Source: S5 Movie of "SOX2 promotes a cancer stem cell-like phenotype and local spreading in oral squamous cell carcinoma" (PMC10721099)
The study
The authors measure cancer stem cell marker genes in tumour core, close margin and distant margin tissue from patients, then lower SOX2 by transient siRNA transfection in two human tongue squamous carcinoma cell lines, CAL27 and SCC15, and test migration, growth without anchorage and response to cisplatin.

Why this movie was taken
It is the control for the CAL27 3D tumor spheroid assay. The CAL27 cells received a negative control siRNA (cntr); a companion movie shows CAL27 cells given SOX2 siRNA. Cells were seeded at 15,000 per mL in ultra-low attachment plates in sphere medium, at 37°C and 5% CO2. One panel, greyscale, apparently transmitted light, with no fluorescent marker described. Leica THUNDER DMi8 microscope, 10x, time lapse stated as 6 days; frame interval not given and no clock printed. Scale bar 100 µm.

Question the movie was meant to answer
How do control CAL27 cells behave over time when they cannot attach to the plate, and do they form spheroids, how many and of what size?

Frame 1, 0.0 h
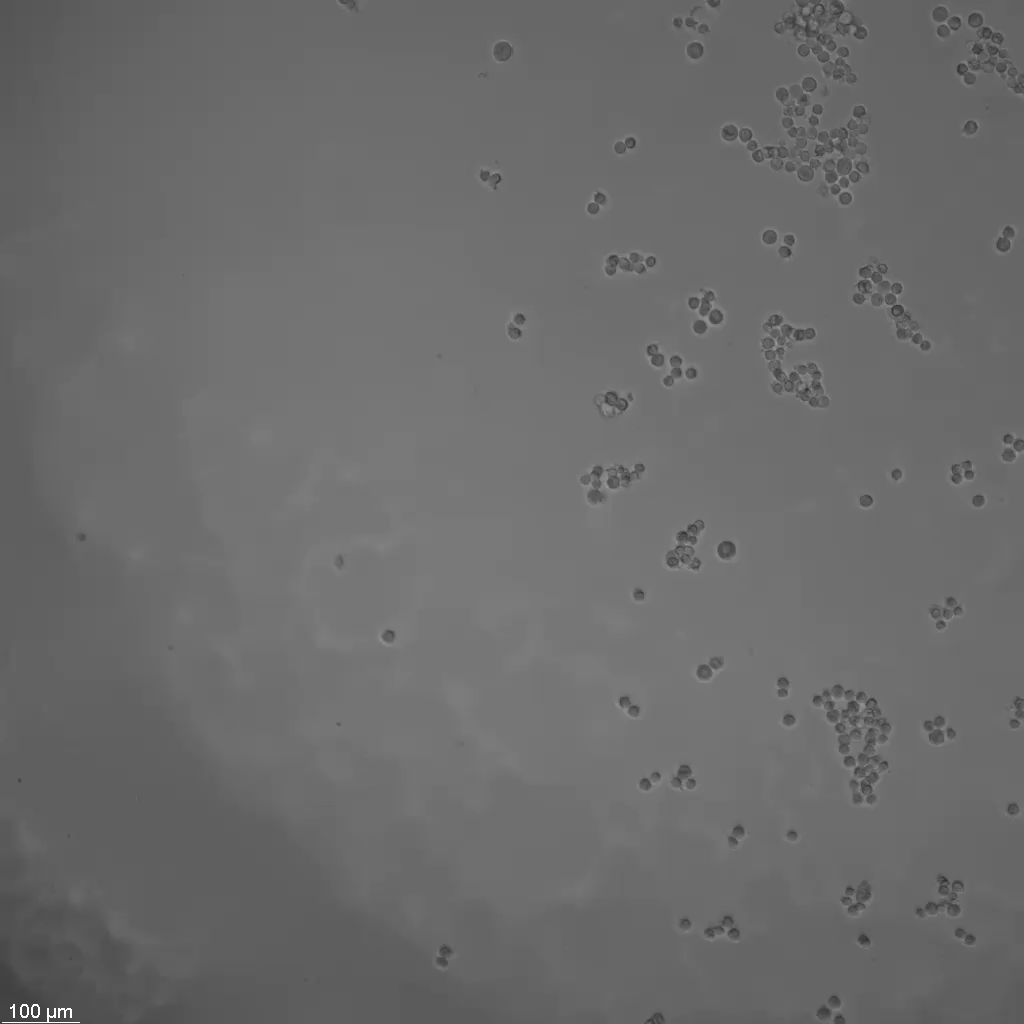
These are CAL27 cells, a tongue squamous carcinoma line of epithelial origin, held on a surface that gives their integrins almost nothing to grip. Attached epithelial cells get survival signals from matrix through integrins; without them, normal cells usually die by anoikis. Carcinoma cells that tolerate this can survive, divide and bind one another through cadherins, and as junctions and cortical actomyosin tighten, a loose cluster compacts into a spheroid. Sphere medium is generally used to favour stem-like cells, where SOX2 is thought to act. The control siRNA should leave SOX2 in place, so this movie sets the baseline for the knockdown.

At the start, the cells are suspended and unspread: nearly all are round, roughly 15 µm across with a few near 25 µm, and none shows a lamella. They are already gathered into pairs, short chains and open, raft-like groups of up to several dozen, but each cell keeps its own outline and gaps remain, so contact has begun without compaction. Settling or incomplete dissociation probably produced these groups, which means later spheroids need not be clonal. A few ragged or blistered cells look damaged, perhaps from transfection or handling. Cells are sparse across half the field, so local density may decide where spheroids form.

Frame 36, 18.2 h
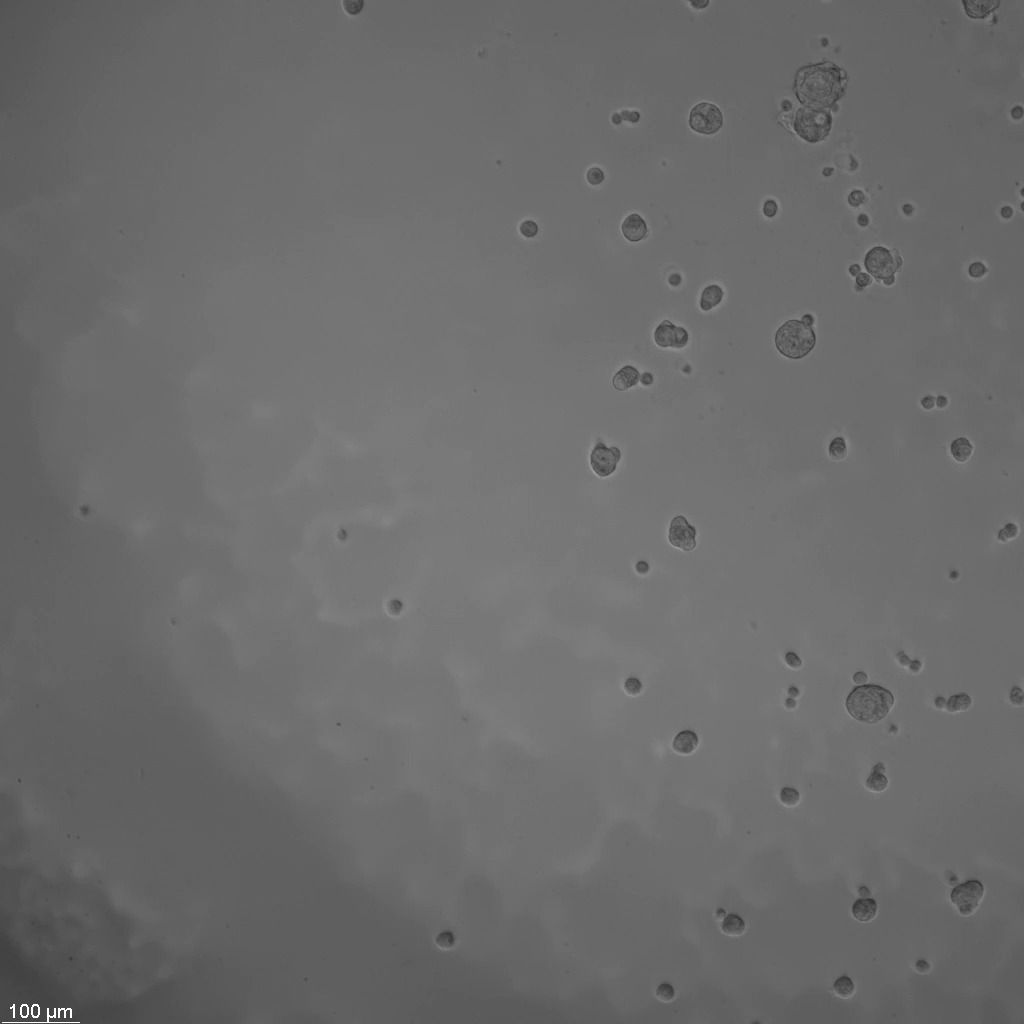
The CAL27 cells have compacted: the open rafts are now about a dozen smooth, tightly packed aggregates, the larger ones roughly 45-65 µm across. The rafts drew inward over the first 6 h, became lumpy clumps with cells bulging from the edges by about 9 h, then smoothed and rounded between 12 and 18 h as cell outlines blurred. This order fits cadherin contacts spreading first, then cortical actomyosin tension minimising the surface, though neither is labelled; in other cell lines E-cadherin and actin drive these two phases (PMC6361217).

Growth is not needed to explain their size: the lower raft of about 45 cells, each near 14-15 µm, holds about the volume of the 61 by 49 µm body it became. It also shed fragments that rounded up separately, so one raft can seed several spheroids. Two large aggregates from the crowded upper rafts have moved together and now touch, perhaps starting to fuse. Even pairs have merged into single outlines, while isolated cells stay round and single, which supports local density setting spheroid size. Fewer separate bodies therefore reflects merging, not necessarily death.

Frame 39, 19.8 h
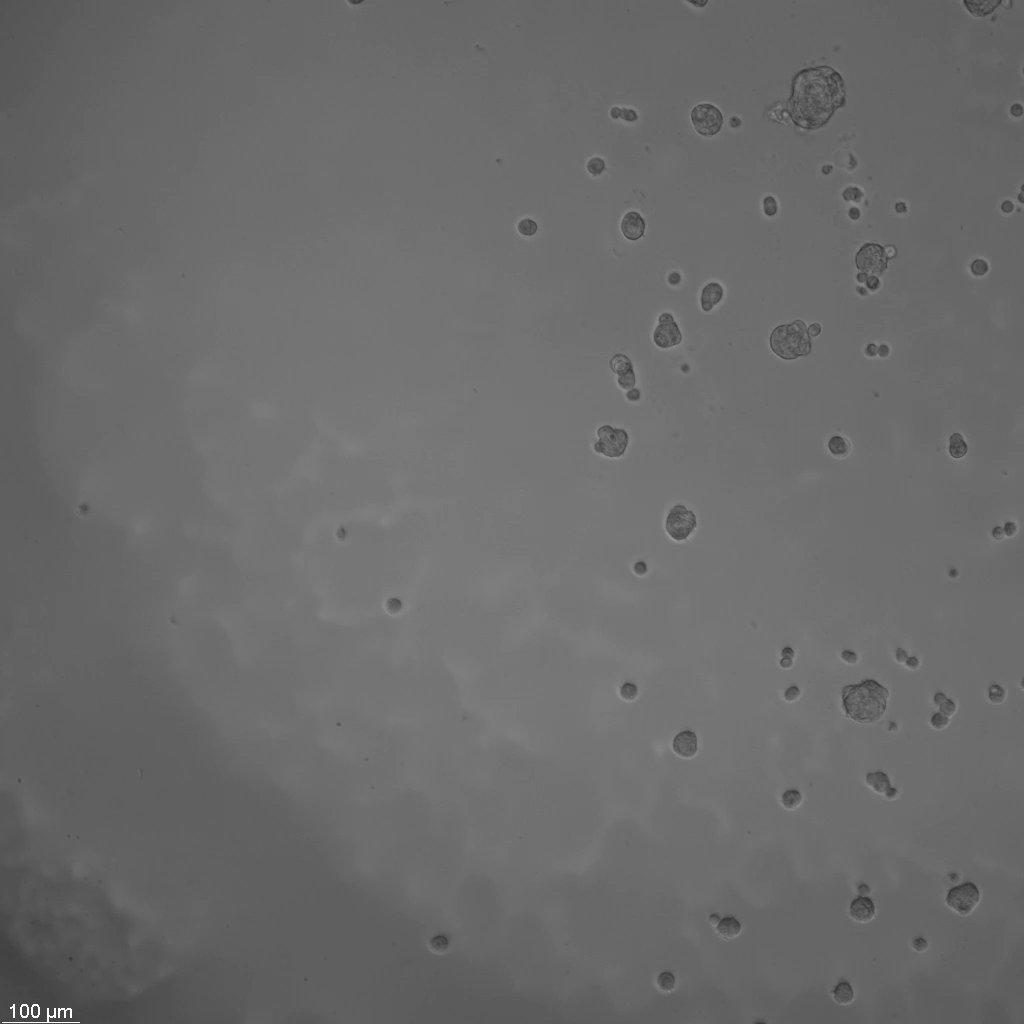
The two largest touching CAL27 aggregates have fused into a single body in about 1.5 h: they overlapped by 18.7 h, lost their boundary by 19.2 h and were rounding by 19.8 h. The new body is roughly 70 by 80 µm, about what the two earlier volumes would give, so this spheroid enlarged by merging, with no growth required. Probably new cadherin contacts sealed the interface while surface tension closed the waist. Ragged material stays outside as a tail, probably damaged cells that adhere poorly.

Elsewhere the aggregates remain fluid. One loosely lobed clump rounded up, yet a previously smooth spheroid now bulges on one side, and a compact small cluster extended into a short chain. The smooth outlines at 18 h were therefore a passing state. Local differences in contractility, cell rearrangement, mitotic rounding or rotation could each cause this. One small cell has become a doublet, which may be division or only a pair turning into view.

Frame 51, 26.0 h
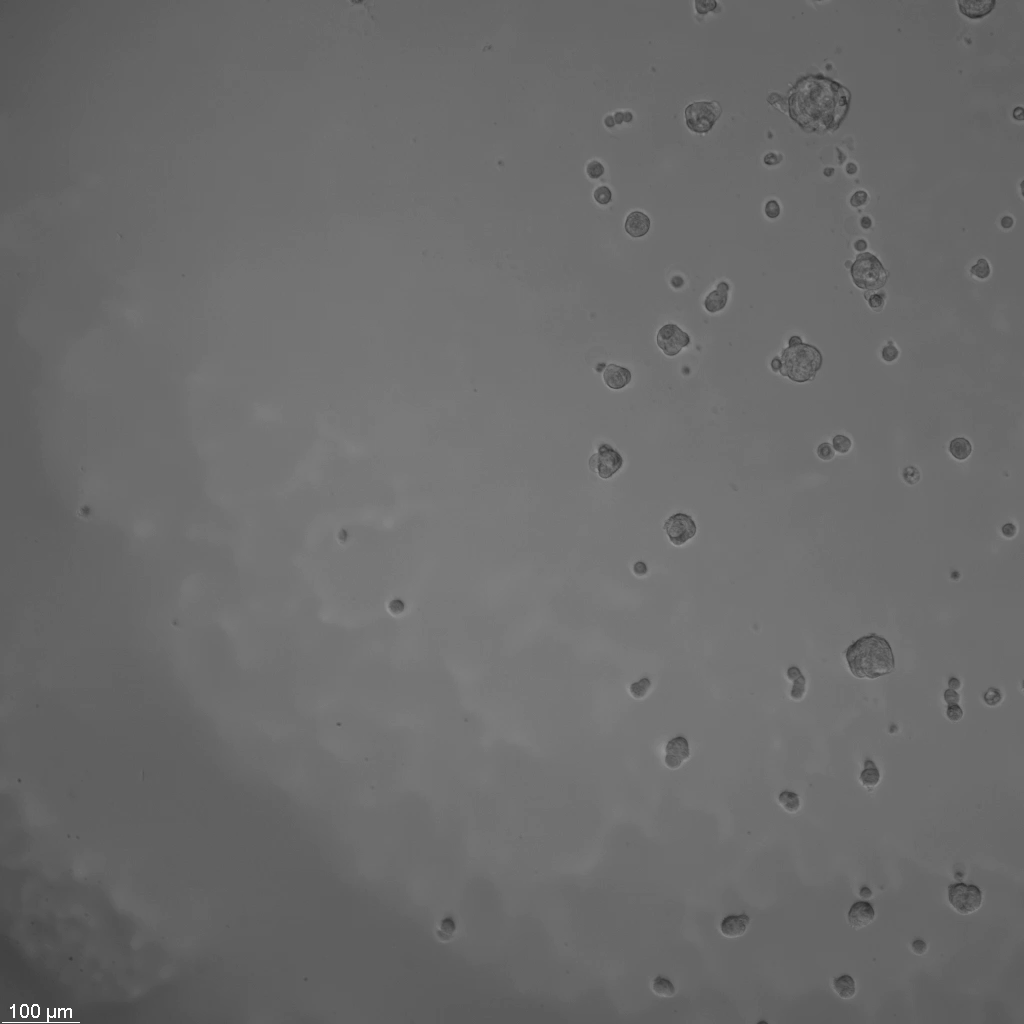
The CAL27 aggregates now grow mainly by capturing neighbours. The large lower spheroid touched a few small cells by 22.9 h and had taken them in by 23.9 h; it is now about 60 µm across, so capture can account for its modest enlargement. A loose column of cells also tightened into one round body within about 3 h. Cadherin adhesion and cortical tension would explain both, while the travel between contacts is probably largely passive drift, since these cells have little to crawl on.

The fused spheroid keeps its roughly 80 µm size but looks patchier inside, perhaps from vacuoles or dying cells. Other clusters bulge and re-round, so cell rearrangement continues.

One rounded body became two adjoining cells by 21.8 h and stayed so. It had been a visible pair until about 16 h, so a compacted pair that reopened fits better than division. Near it, a paired cell turned pale and swelled into a ghost by 22.9 h while its partner stayed intact. A drifting ghost, probably the same cell, then shrank and regained dark internal structure by 26.0 h. That could be recovery from swelling or the condensed remnant of a dead cell, so pallor alone does not show lysis here.

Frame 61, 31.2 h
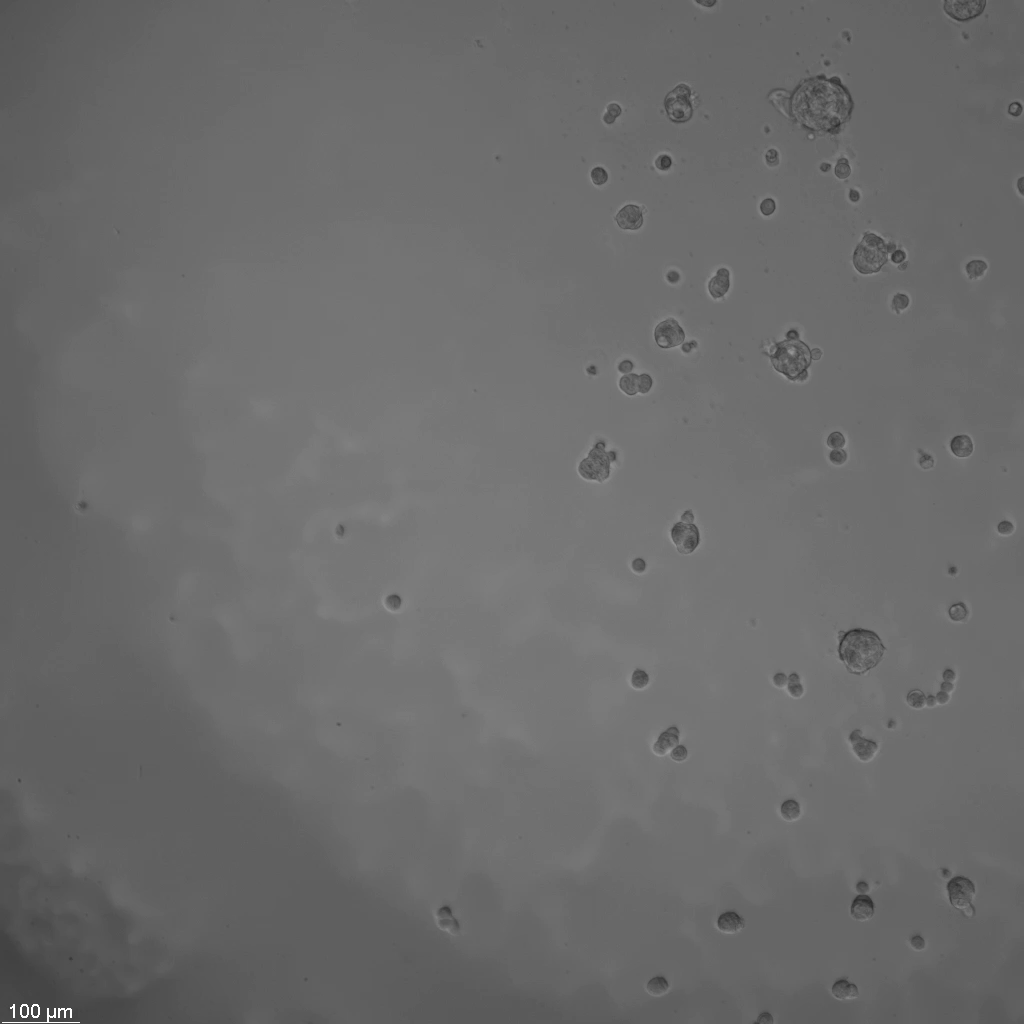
Small CAL27 clusters are loosening while the large spheroids stay intact, so compaction is reversible where each cell has few neighbours. One small, nearly smooth cluster became lobed by 27.6 h and is now two rounded bodies beside a third; another grew progressively more lobed, and a round spheroid elongated and gained a bud. Weaker cadherin contacts or rising cortical tension, including mitotic rounding, could each make cells bulge out. Rotation explains some changes, such as satellite cells swinging around an aggregate, but hardly the sustained separation.

A three-lobed group has opened into a chain of five bodies. No cell joined it, since the swollen neighbour beside it stayed apart, so overlapping cells mostly unfolded, perhaps with a division. The large end cell became ragged at 29.6-30.7 h and is smooth and round again, which fits blebbing in a live cell.

The two largest spheroids remain near 80 and 60 µm, showing neither net growth nor clear capture, so the earlier capture phase has paused. The fused body is rounder and more evenly textured inside, which weakens the suggestion of vacuoles or dying cells and probably reflects continued remodelling. Ragged material still clings outside it.

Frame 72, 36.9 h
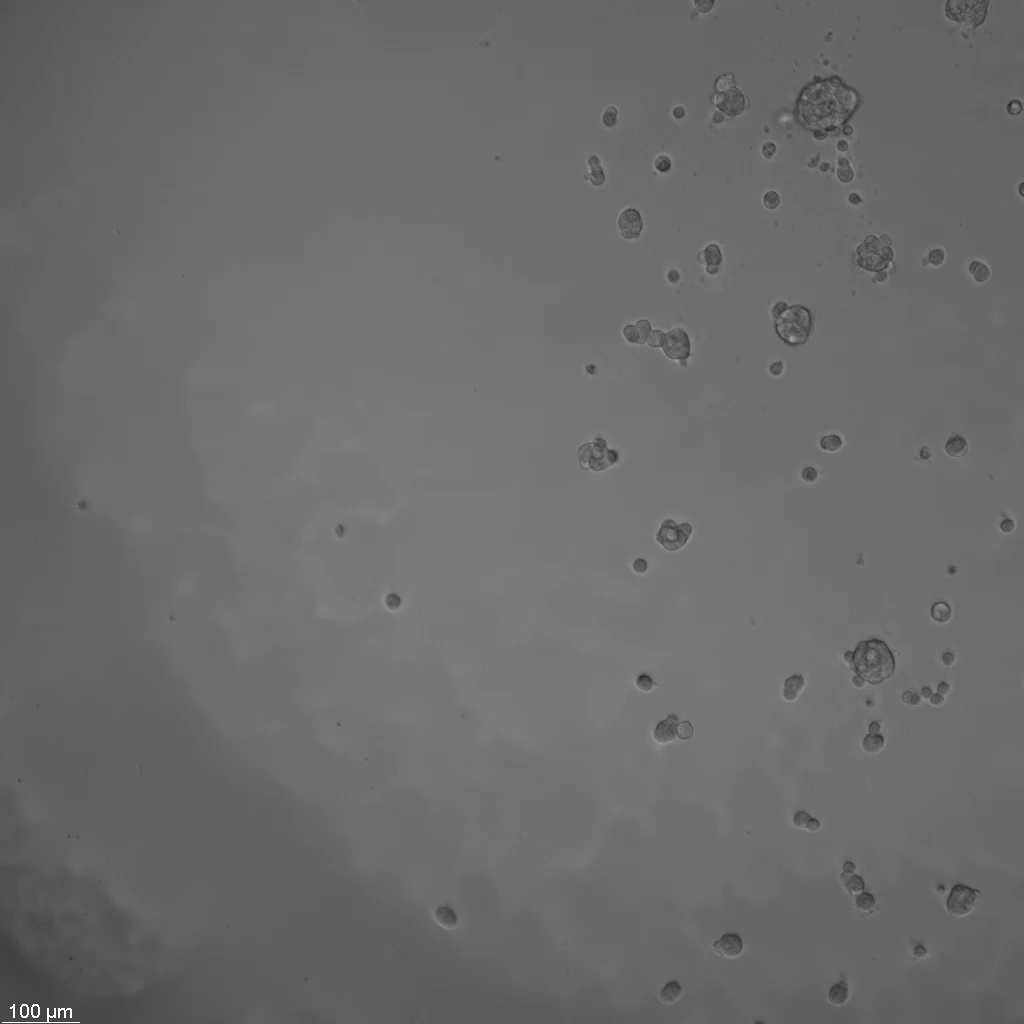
The CAL27 cells are still exchanging partners, and joining does not ensure fusion. A three-cell group attached to a small spheroid by 33.3 h, yet over 3 h later it remains a beaded chain; the two large aggregates fused in about 1.5 h. Contact area, junction strength or cortical stiffness may set the difference. Meanwhile a pair separated by 33.3 h and stayed apart, one end of the five-body chain broke away, and a mid-sized spheroid apparently shed a satellite cell by 35.9 h, then looked smoother. Another smooth aggregate became a rosette of bulging cells, extending the loosening beyond the smallest clusters.

The lower large spheroid developed a pale, round, sharply bounded structure inside from about 34.8 h, and a smaller cluster now shows one too. Large vacuoles, an early lumen or engulfed cells are possible; transmitted light cannot separate these. The two largest spheroids remain near 80 and 55-60 µm, so any division or capture has added no clear net volume.

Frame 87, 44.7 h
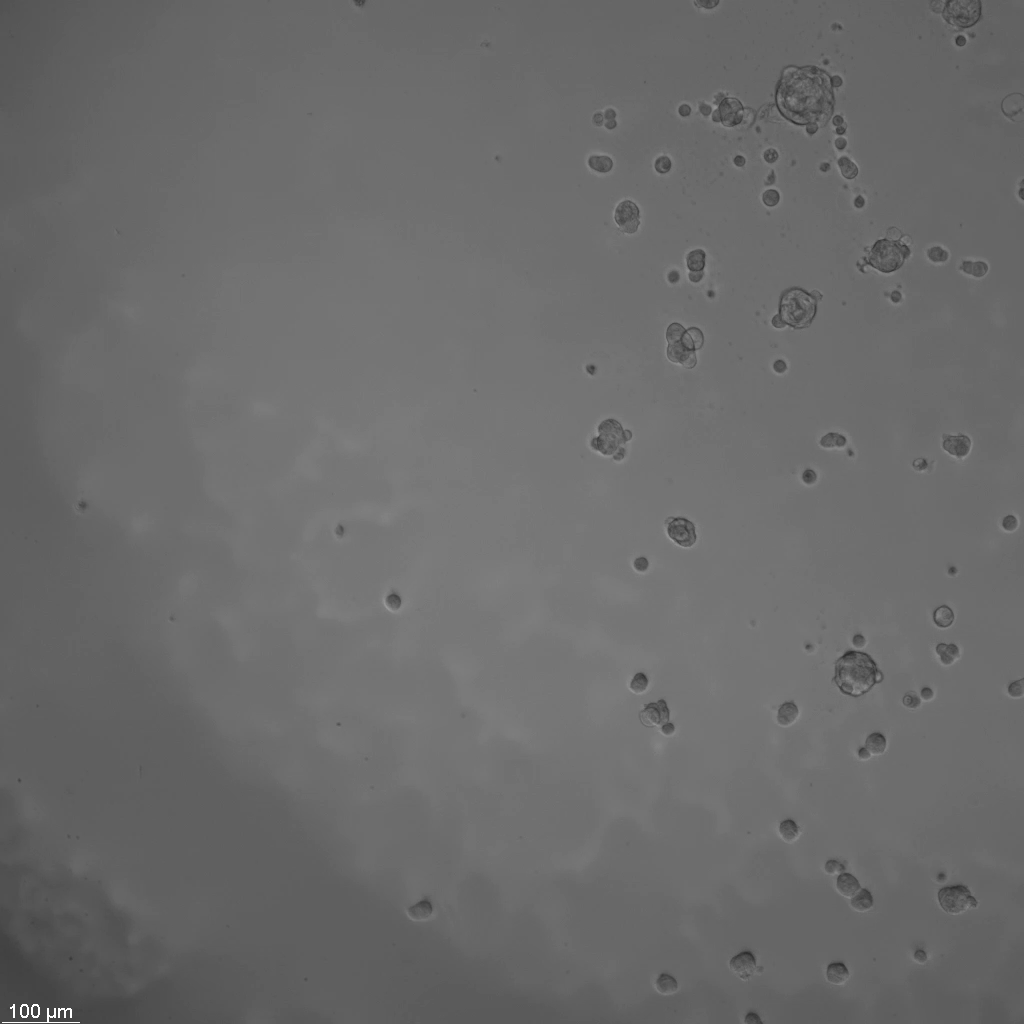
The CAL27 cells are folding open chains into compact groups. The three-cell chain attached to a small spheroid collapsed against it by about 40.5 h, though its lobes remain separate, so the earlier lack of fusion was partly slow rearrangement. Two cells from the five-body chain joined a neighbour, stayed in a row until about 43.7 h, then closed into a triangle; two doublets also rounded into single outlines. Adding cadherin contacts while lowering exposed surface would favour this.

Pale, thin-rimmed bodies have become conspicuous, on several clusters and as one isolated cell near 30 µm. Swelling from failing membranes is likely, but large blebs or vacuoles could look similar.

The lower spheroid's pale internal structure left the centre: it lay at the margin by 37.9 h, and a pale blister stood on that side at 38.5 h. Rotation could bring a fixed structure there, but a swollen or engulfed cell pushed outward fits the blister better than a central lumen does. In the smaller cluster, a pale interior persists despite bulging and re-rounding. The fused spheroid gained a smoother, sharper rim, probably from flattened outer cells, yet the two largest remain near 80 and 60 µm: remodelling without clear net growth.

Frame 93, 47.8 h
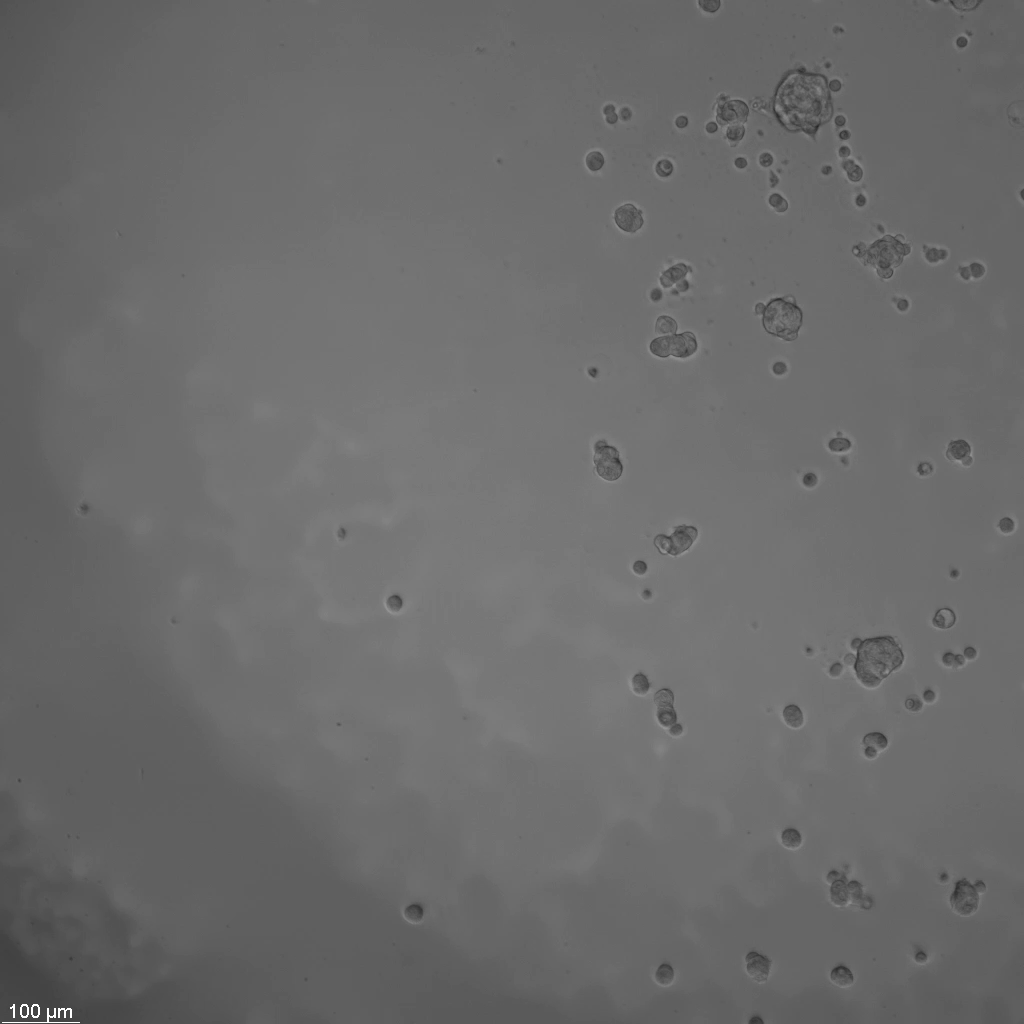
The small CAL27 clusters keep switching between compact and open, so the earlier folding was not a lasting gain. A rosette drew into a short column with one bud, while a compact oval cluster began opening by about 45.7 h and became a lobed body roughly 65 µm long, including a pale cell at one end; the three-cell triangle reopened into a row. Cadherin contacts probably hold these cells loosely enough for changes in cortical tension, or slow rolling, to rearrange them. A nearby doublet broke abruptly into several bodies near 46.8 h; fragmentation or loosening fits better than one division.

The pale bodies now seem to have different fates. The isolated one has faded to a ghost, consistent with lysis or loss of focus. Another, on a cluster, stayed attached and now has ordinary texture and contrast, so pallor need not mean failing membranes: recoverable swelling or large blebs are possible.

The fused spheroid remains near 80 µm; the lower one is about 65 µm, too small a change to show growth.

